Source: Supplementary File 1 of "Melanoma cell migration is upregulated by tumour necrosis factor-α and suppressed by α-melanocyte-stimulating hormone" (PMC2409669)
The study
The authors use scratch assays on two cultured human melanoma lines, HBL and C8161, to test how the inflammatory cytokine TNF-α, the peptide α-MSH and a neutralising antibody to the β1 integrin subunit affect cell migration.

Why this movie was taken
It shows C8161 cells, grown to about 90% confluence, after a pipette tip was drawn across the layer to make a cell-free gap (nominally about 1 mm wide). The image is a single greyscale phase-contrast field with no fluorescent marker. The burned-in label reads "C8161+-B1", which points to the β1 integrin antibody experiment (4 µg/ml); the caption does not describe the file, and it is unsure whether this field is the antibody-treated or the untreated culture. The printed clock runs from 13:42:37 Wednesday to 11:28:16 Thursday, about 21.8 h. The methods state one recorded frame every 2 min, but many frames in the file are repeats. No scale bar.

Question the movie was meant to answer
How do the cells on either side of the gap behave over about a day, and does blocking β1 integrin make a difference?

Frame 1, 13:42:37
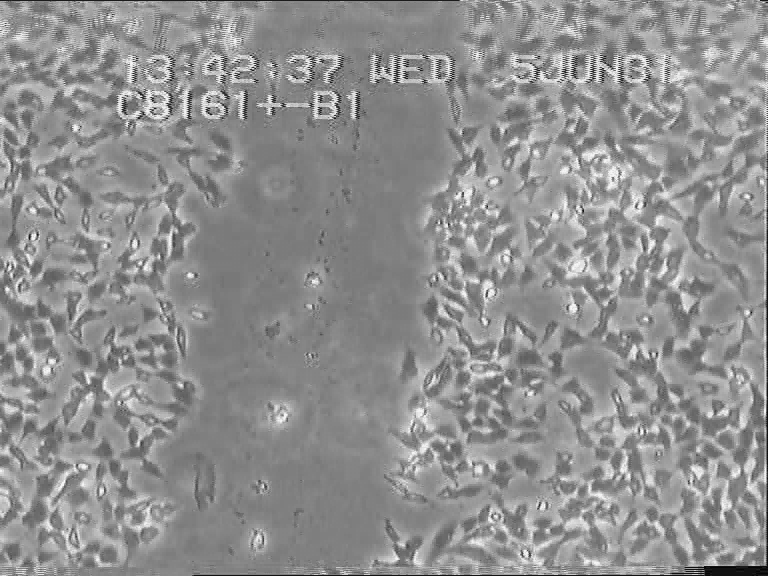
C8161 is an invasive human melanoma line, and its cells normally crawl as loosely connected individuals rather than as a sealed epithelial sheet. To advance, a cell pushes out an actin-driven protrusion, grips the matrix through integrins, pulls with actomyosin and releases its rear. β1 pairs with several α subunits to bind collagen, laminin and fibronectin, and links them through talin to actin. Blocking it should weaken that grip, although other integrins such as αvβ3 might compensate. The scratch removes neighbours from one side of the edge cells, so the experiment asks whether they move into the free space and whether they need β1 to do so.

At this starting point the gap is essentially unoccupied, holding only a few rounded, phase-bright cells or remnants, scraped debris and an isolated flattened cell or two near the margins. Both borders are ragged, and their spindle-shaped and polygonal cells share no clear orientation toward the gap, so a coordinated migratory response is not evident yet. Most cells are flat and phase-dark, hence attached; the scattered bright, round ones could be dividing, dying or poorly attached. Openings within the layers fit incomplete confluence, leaving cells room to move there too. One frame cannot reveal whether antibody is present.

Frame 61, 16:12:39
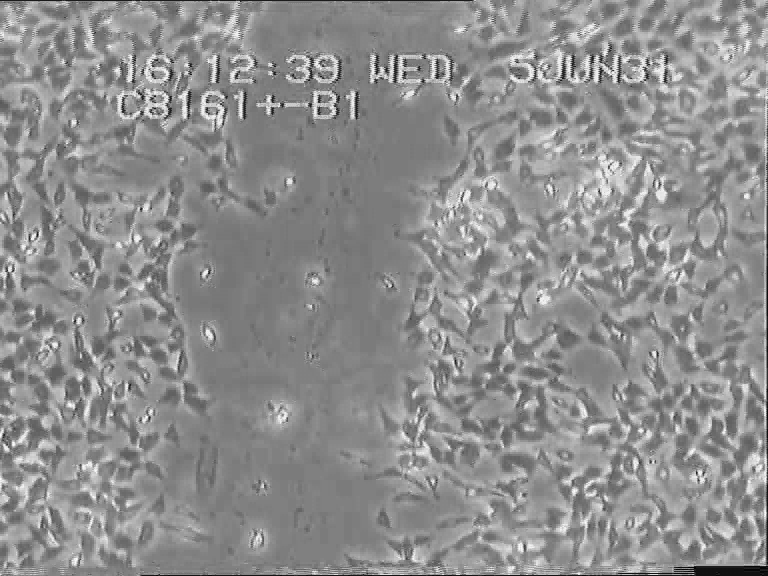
The C8161 cells are now clearly motile, but they enter the gap singly and unevenly, not as a front. The clearest advance is a short chain of elongated cells reaching out from the upper left margin. The opposite margin sends out thin processes and edges forward slightly lower down, while much of both borders has barely shifted in 2.5 h.

A dark body I had counted as debris appears to be a living cell: it crawls several cell lengths along the gap, roughly parallel to its edges, and ends at the tip of that chain. Its path suggests that free space permits movement without dictating direction. Cells also exchange places and reshape openings inside the layers, so motility is not confined to the wound edge, probably through repeated protrusion, adhesion and release.

Bright compact cells now lie just off both margins, probably weakly spread. Adhesion is at least sufficient for crawling, which is compatible with no antibody, incomplete block, or compensation by other integrins.

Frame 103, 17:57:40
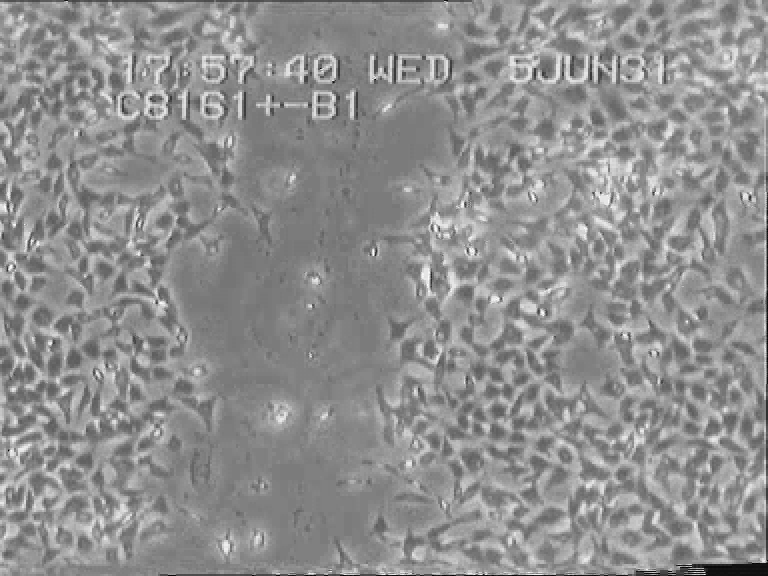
The gap is still being entered by individual C8161 cells, and some of their movement is sideways or backward, so it narrows only slightly. The earlier chain off the upper left margin has not led an advance: its cells rearrange into a branched bridge, and the tip shifts along the gap more than across it.

The compact bright cells help explain this. Of the two beside the left margin, one lengthens along the border until about 17:12 and then shortens into a small branched cell just below the bridge, still outside the edge; the other travels along the border in the opposite direction. A cell that probably left the lower right margin ends compact well inside the gap. These cells are therefore motile despite little spreading, perhaps through short-lived, weak adhesions. The central bright bodies stay put, fitting dead cells or debris.

Within the layers, cells keep exchanging neighbours, and some look more polygonal, although the changing contrast weakens that reading. Reduced β1 grip could favour compact crawling, but untreated melanoma cells can do it too, so treatment remains unresolved.

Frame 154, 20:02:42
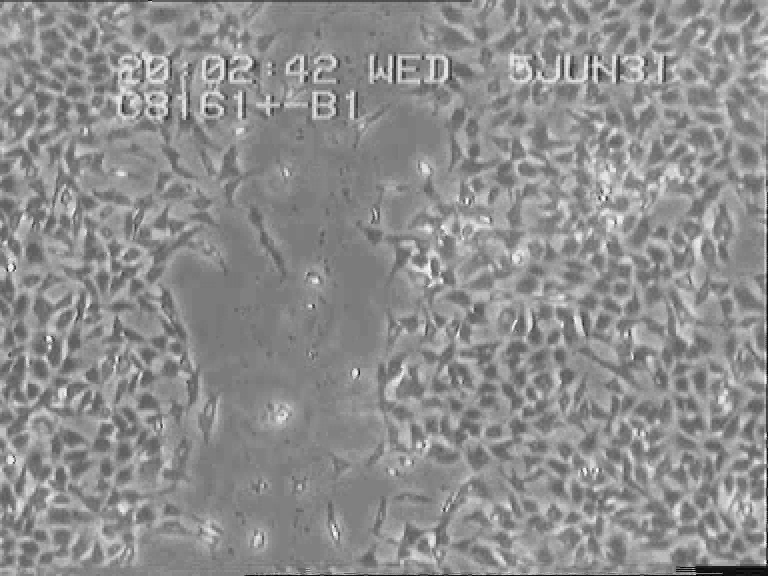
C8161 cells now colonise free space fastest where it is small and surrounded. In the right-hand layer, neighbours push into a rounded opening and an elongated cell spans it by 20:02, while another opening forms nearby. Random crawling from all sides could explain this without any special wound signal; the much wider scratch narrows far less.

In the scratch, the tip cell of the left-hand branched bridge stretches into a long spindle and separates, leaving its former partners anchored near the margin. Its protrusion apparently pulled harder than its contacts could hold, which fits weak, reversible cell–cell adhesion. Opposite, edge cells extend processes and advance locally. A spindle cell near the bottom crawls mainly along the gap.

The compact cell well inside the gap drifts toward the right border, then turns along the gap, so its excursion yields little closure. A slender cell just off the lower right margin does cross: it becomes compact by about 19:12 and moves inward a cell length or more by 20:02. The central bright bodies present from the start stay fixed, supporting debris or dead cells. Spindle stretching implies some working matrix grip, whether through β1 or other integrins; treatment stays unresolved.

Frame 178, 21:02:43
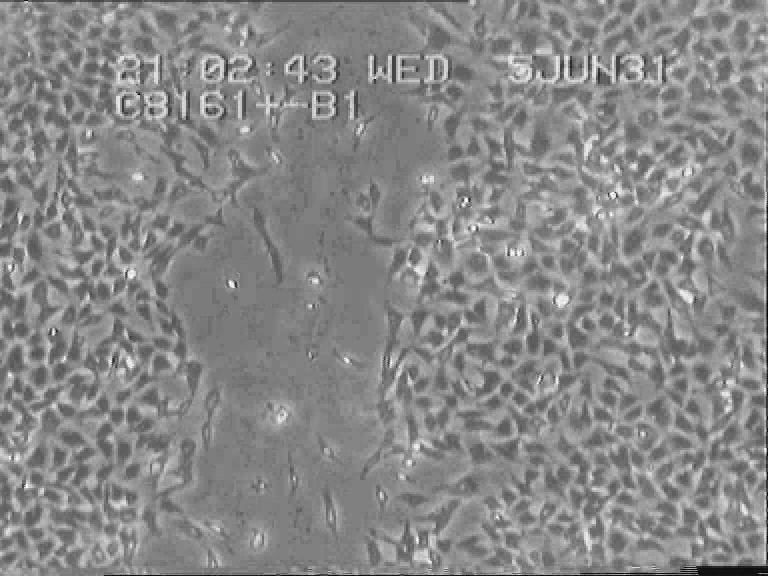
The C8161 cells still seed the gap one by one, and over this hour several switch between stretched and compact forms. The small cell just below the left-hand bridge, probably the compact one that has lingered off that margin, stretches inward; between about 20:27 and 20:52 it shortens into a bright, compact body and drifts farther in. Its rear probably let go and actomyosin pulled it forward, so release here accompanies weaker spreading. At the lower right, an edge cell leaves as a slender spindle. The spindle freed earlier barely moves: its two ends may be pulling against each other, so good spreading does not guarantee speed.

The compact cell that recently crossed the lower gap re-spreads into a spindle beside a fixed bright body, and the older compact migrant crawls up the gap and away from the right border. Living arrivals can thus be told from the central bodies that have never moved. A bright cell in the upper gap also shifts about a cell length, so it too is probably alive.

In the right-hand layer, cells crowd into the second opening while the scratch stays wide. A cell rounds up there and stays bright for at least 40 min, perhaps in mitosis or dying; no division is clear. Treatment remains unresolved.

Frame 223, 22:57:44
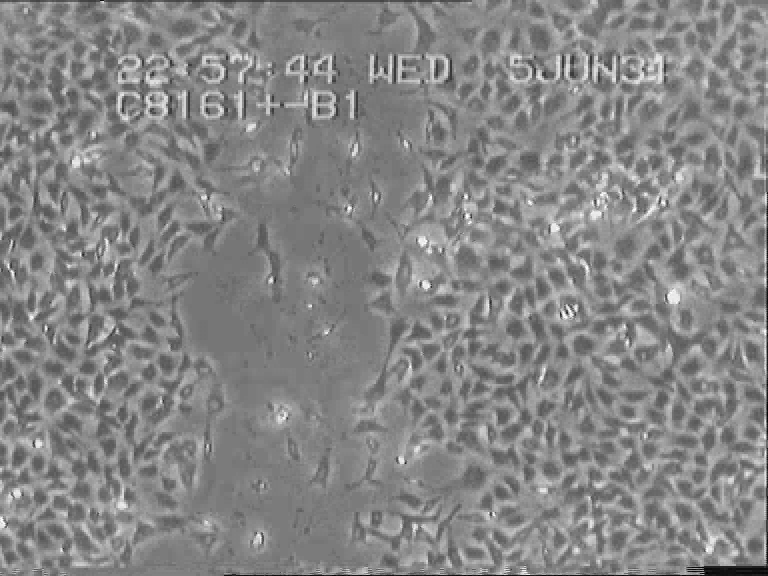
The C8161 cells now scatter through the upper gap, while the middle stays almost as wide as before. On the right of the upper gap, the branched group comes apart into separate compact and spindle cells. With the cells already there, they now dot most of that width, again suggesting weak cell–cell adhesion. The left-hand bridge also keeps rearranging.

The compact cell that left the left margin crawls steadily inward and reaches the lower end of the nearly stationary spindle by 22:57. So it outpaces a better-spread cell, as expected if weaker grip lets the rear release easily. The largest lower-gap spindle instead travels up the gap, adding nothing to closure.

In the right-hand layer, a rounded cell, probably the one noted earlier, stays bright until at least 22:22 and breaks into several bright lobes by 22:37. The long rounding and irregular pieces lean toward apoptotic blebbing, but a division cannot be excluded without seeing daughters flatten. Treatment remains unresolved.

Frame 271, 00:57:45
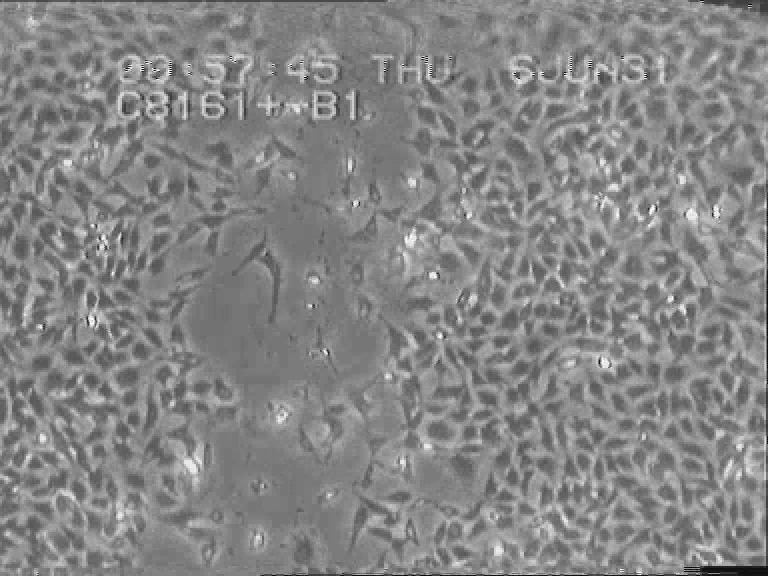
The C8161 cells keep reshaping inside the gap without becoming a front, and contact between two of them lasts without producing travel. The compact cell that caught up with the stalled spindle loses its bright, rounded form between about 23:17 and 23:37, probably by re-spreading into a long, curved cell, while its partner bends and sends a process back toward the left margin. They still touch at 00:57. Compactness is therefore probably a reversible state, and this cell still has enough matrix grip to stretch, through β1 or other integrins.

At the neck above the wide middle, slender cells from the left margin nearly reach the scattered right-hand cells. Lower down, separate cells gather into a loose ring. The compact migrant that came off the lower right margin hours ago reaches the middle of the gap and spreads thin processes by about 00:17, ending near a small bright body that has never moved. It too can switch from compact to stretched.

In the right-hand layer, a second round cell becomes two-lobed by 23:37, possibly dividing. The earlier lobed cell fades among its neighbours, which makes apoptosis less certain than I suggested. The bare part of the wide middle shrinks by perhaps a fifth, partly because cells inside it spread; treatment remains unresolved.

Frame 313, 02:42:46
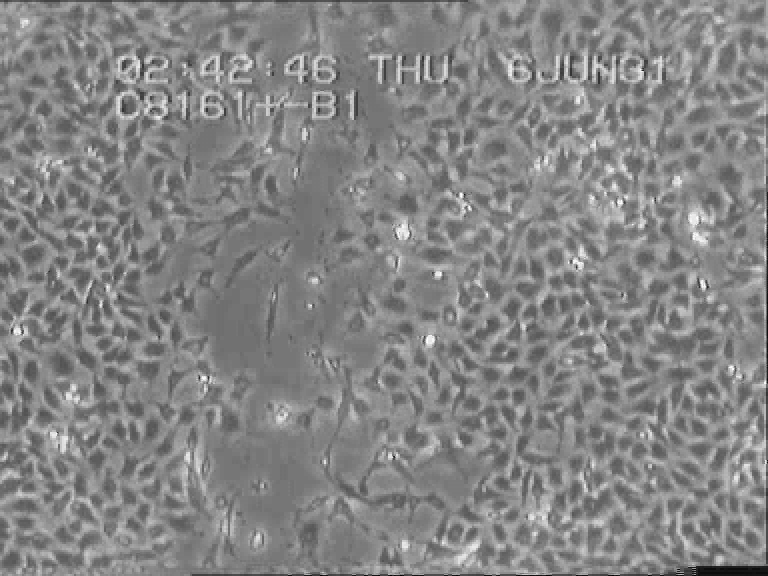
The C8161 cells now narrow the gap more by filling in behind scattered pioneers than by moving an edge; roughly a third of the remaining bare space is taken. Cells off the right margin populate that side of the wide middle, and at the neck above it only a narrow strip still separates them from cells of the left margin. The paired spindles part by about 02:22, after some three hours together: one straightens and thins without travelling, the other lies closer to the left margin. So even a lasting contact did not hold them or make them move as a unit. Lower down, the loose ring breaks up by about 02:02, and by 02:22 slender cells join end to end in a long, branched strand running mostly along the gap, probably held by weak contacts and traction.

Division probably adds cells. In the right-hand layer, a cell round by 01:27 is a pair by about 01:52 and indistinct among flat neighbours by 02:42; two others go from round to paired. That timing fits mitosis and weakens my earlier lean toward apoptosis. Gap filling may therefore mix migration with proliferation; treatment remains unresolved.

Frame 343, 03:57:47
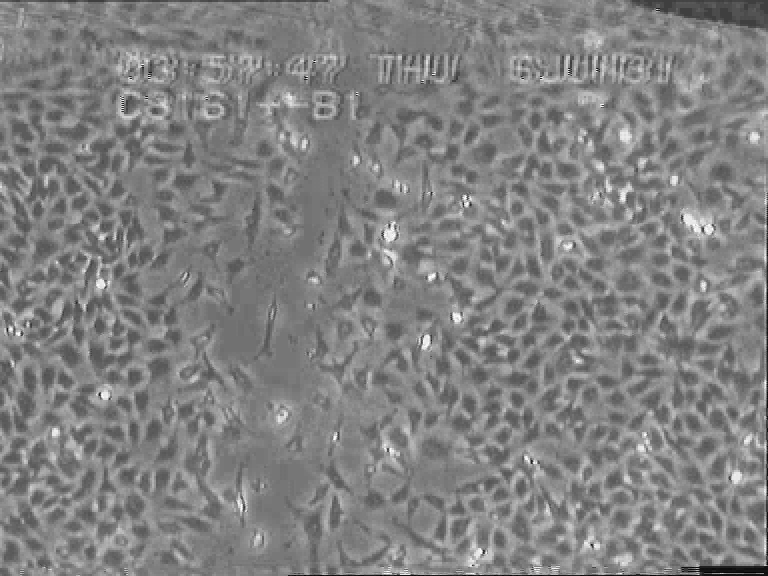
The C8161 cells keep infilling the gap from both sides while undoing the links they have just made. In the lower gap the branched strand fails link by link: the top of its trunk pulls free by about 03:42 and its remaining sideways contact parts by 03:57, leaving short spindles almost tip to tip. That supports traction outpulling weak cell–cell contacts, with the cells staying attached to the matrix.

Cells of the left margin now contribute too: several edge into the wide middle beside the central bright body, and a bright spindle lies farther into the lower gap. At the neck, the left-hand cells re-form into spindles along the gap and others line its right side, so the last strip stays open. The lone spindle still stretches without travelling.

Beside an opening near the right margin, one cell stays round for at least 75 min, lengthening only at the end, and a second rounds up by about 02:57 and remains so. Slow mitosis or death would fit; neither yields clear daughters. Such rounded cells mean bright bodies cannot simply be counted as divisions. Treatment remains unresolved.

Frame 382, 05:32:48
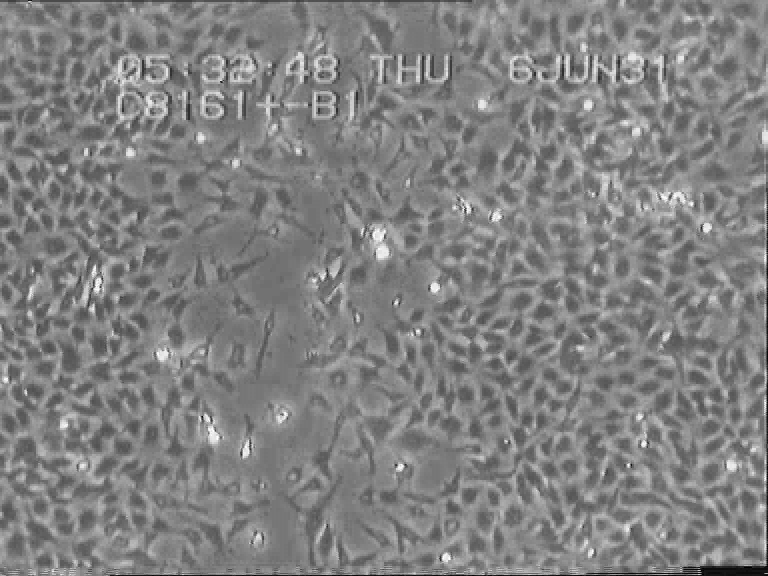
The C8161 cells now narrow the upper part of the wide middle mainly from the left. By 05:32 several have stretched into spindles pointing into the gap, leaving cell-poor pockets behind them. The margin is thus loosening as cells disperse, as expected if their traction overcomes weak cell–cell contacts. At the neck, slender cells have almost crossed the last strip. The lone spindle tilts but still barely travels.

In the lower gap, the short spindles left by the strand join other slender right-hand cells in a new branched link reaching toward the left. A bright spindle shortens and crawls up the gap, mostly after 04:47, so motion along the gap persists beside inward infilling.

Both long-rounded cells beside the opening become two-lobed or lobed between about 04:12 and 04:37 and then dim, which could be late division or blebbing. At the right margin, two adjacent cells stay bright and rounded from 04:12 to 05:32 without flattening; one has been bright for hours, favouring stalled division or dying. Deeper in that layer, a cell is round at about 04:17, lobed by 04:37 and faded by 04:57. That speed suits division, though blebbing remains possible. Treatment remains unresolved.

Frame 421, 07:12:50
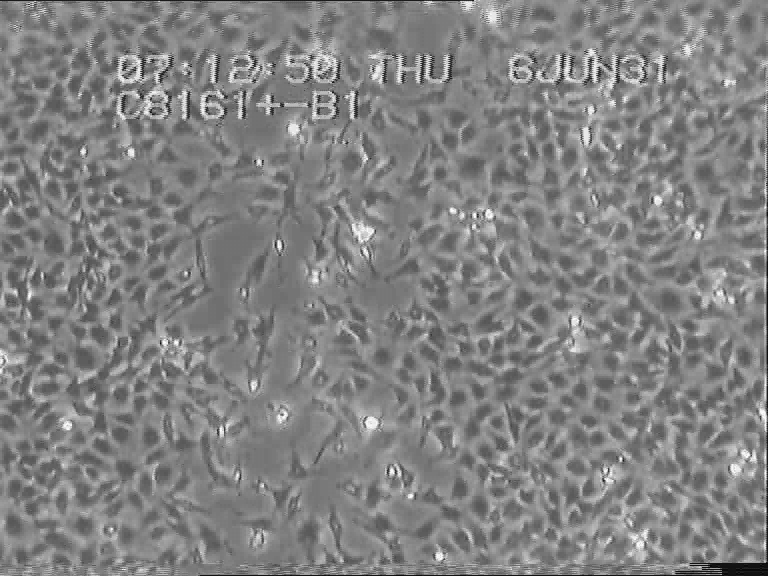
The C8161 cells now break the wide middle into smaller empty pockets by lining up along its centre rather than advancing an edge. At the neck, spindle cells meet across the last strip, and by 06:07 a bright, narrow cell lies just below them and inches down the gap. From below, the bright spindle keeps crawling up the gap, and from about 06:22 its leading process appears to touch the lone spindle's tail. The lone spindle still hardly travels. Elongated left-hand cells now curve around a pocket that stays bare, so they spread along free space as readily as into it, probably guided by contacts that hold only briefly.

Near the right margin, the two long-rounded cells become an irregular, lobed cluster by 06:22. Deeper in that layer, a cell round at 05:52 is several lobes by 06:22 and stays so for 50 min. Both favour apoptotic blebbing over normal division, though blebbing daughters remain possible. Treatment remains unresolved.

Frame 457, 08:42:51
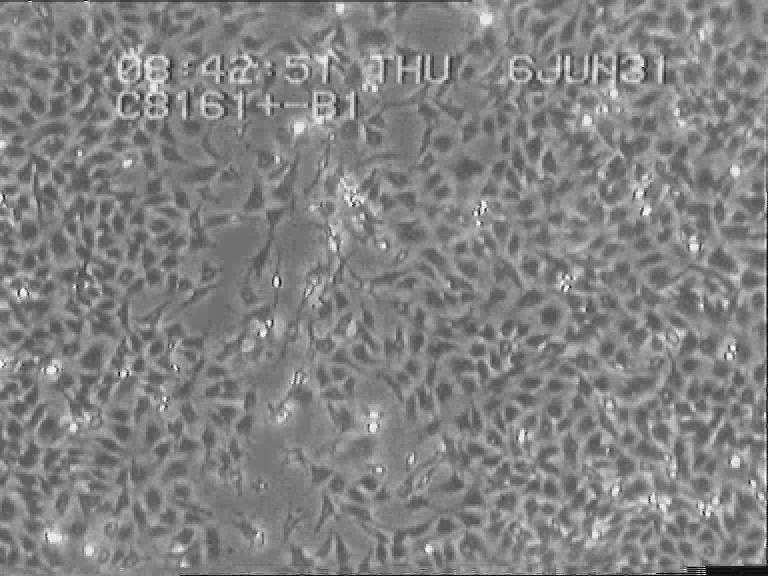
The C8161 cells now divide the wide middle further and fill its smaller pocket first. At the neck, spread, branched cells link the left margin to the central cells by about 08:27, while neighbours largely cover the opening beside the right margin by 08:42; the larger left-hand pocket stays bare. Small, surrounded spaces again fill sooner, probably because cells reach them from several sides. The bright spindle climbs about two cell lengths by 08:12 as it shortens, and the narrow cell below the neck inches down, so opposing streams along the gap persist.

Rounding becomes frequent deep in the right-hand layer. One cell is round at 07:42, paired from 07:57 and fading by 08:42, a sequence that suits division. In the lower gap, a long-round cell also becomes a pair by 08:12. However, another round cell ends in several bright lobes, so some death is possible. Proliferation probably adds to infilling, but daughters are not clearly traced, and treatment remains unresolved.

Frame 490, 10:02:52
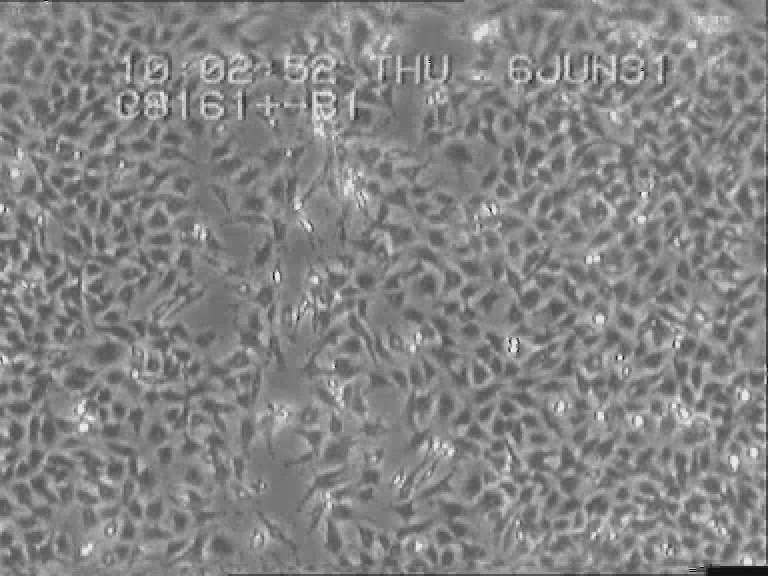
The C8161 culture now adds cells by division while migration keeps subdividing the gap. Deep in the right-hand layer, a cell round from 09:12 to 09:37 is a pair by 09:52, and two neighbours go from round to paired still faster, with the pairs dimming as they probably re-spread. Beside the lower gap, the pair noted at 08:12 loses its brightness by 09:12 and flat cells occupy its place, so daughters probably supply infilling cells locally. Another round cell persists for the full 80 min without dividing, so arrest or death may coexist.

The left-hand pocket shrinks mainly in its upper part, where cells close around it from several sides; its lower part stays bare beside spindles already pointing toward it. Lower down, right-hand cells confine the free space to a narrower strip. Near the upper right margin, one cell spreads exceptionally broadly, so substantial matrix grip remains, through β1 or other integrins; treatment remains unresolved.

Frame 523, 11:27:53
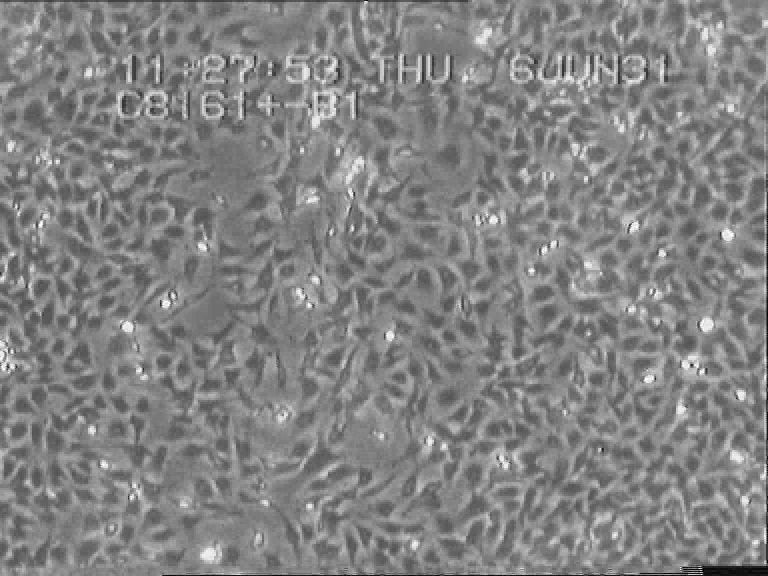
The C8161 cells have now nearly closed the wound, from many local contacts rather than by two fronts meeting. The last bare strip in the lower gap shrinks steadily from 10:32, and by 11:27 elongated cells from both sides cross it obliquely. The left-hand pocket is reduced to a small remnant. Cells also curve around two smooth areas, one near the former upper left margin and one in the lower gap; these could be reopened space or very flat cells. Dispersal may thus reopen space even as the wound fills.

Division probably still contributes. In the right-hand layer, three neighbouring cells round at 10:02 become small or paired by about 10:32 and lose most of their brightness by 11:27. A cell farther out stays round from 10:32 to the end, so delayed mitosis or death remains possible.

Infilling over nearly 22 h shows that these cells kept enough grip to crawl. If antibody was present, it did not prevent closure; without an identified control, any slowing cannot be judged.

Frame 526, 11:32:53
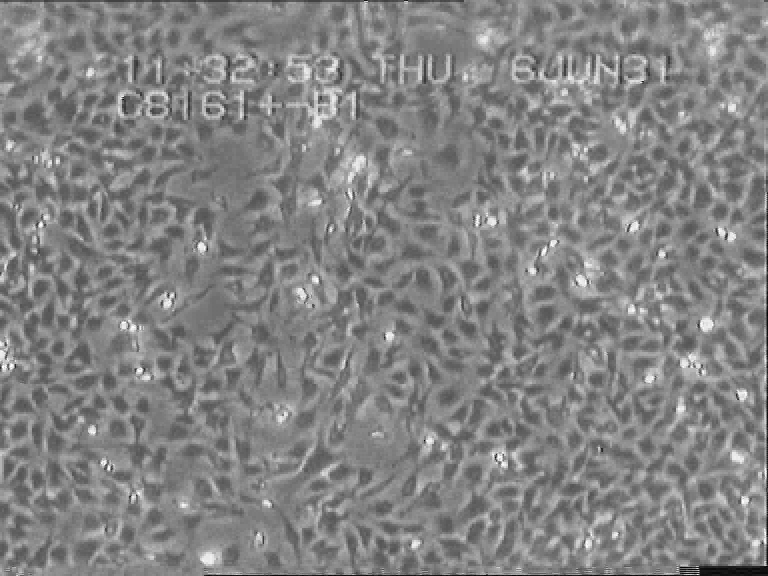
The C8161 cells barely migrate in these five minutes, but several cells in the layers apparently change stage in division. In the outer right-hand layer, a single round cell becomes two adjoining bright lobes, and a round cell in the left-hand layer does the same. Splitting this quickly into two similar lobes fits cytokinesis, when an actomyosin ring pinches the cell in two, better than slow, irregular apoptotic blebbing. The daughters have not yet flattened, so their survival is unproven. Another cell in the right-hand layer becomes compact and bright, perhaps entering mitosis, while the long-rounded cell farther out stays single, keeping delayed mitosis or death possible.

The crossing cells in the former gap hold their positions, and both smooth areas persist. Thus division can add cells while net infilling is too slow to see over minutes. Whether β1 was blocked remains unresolved.

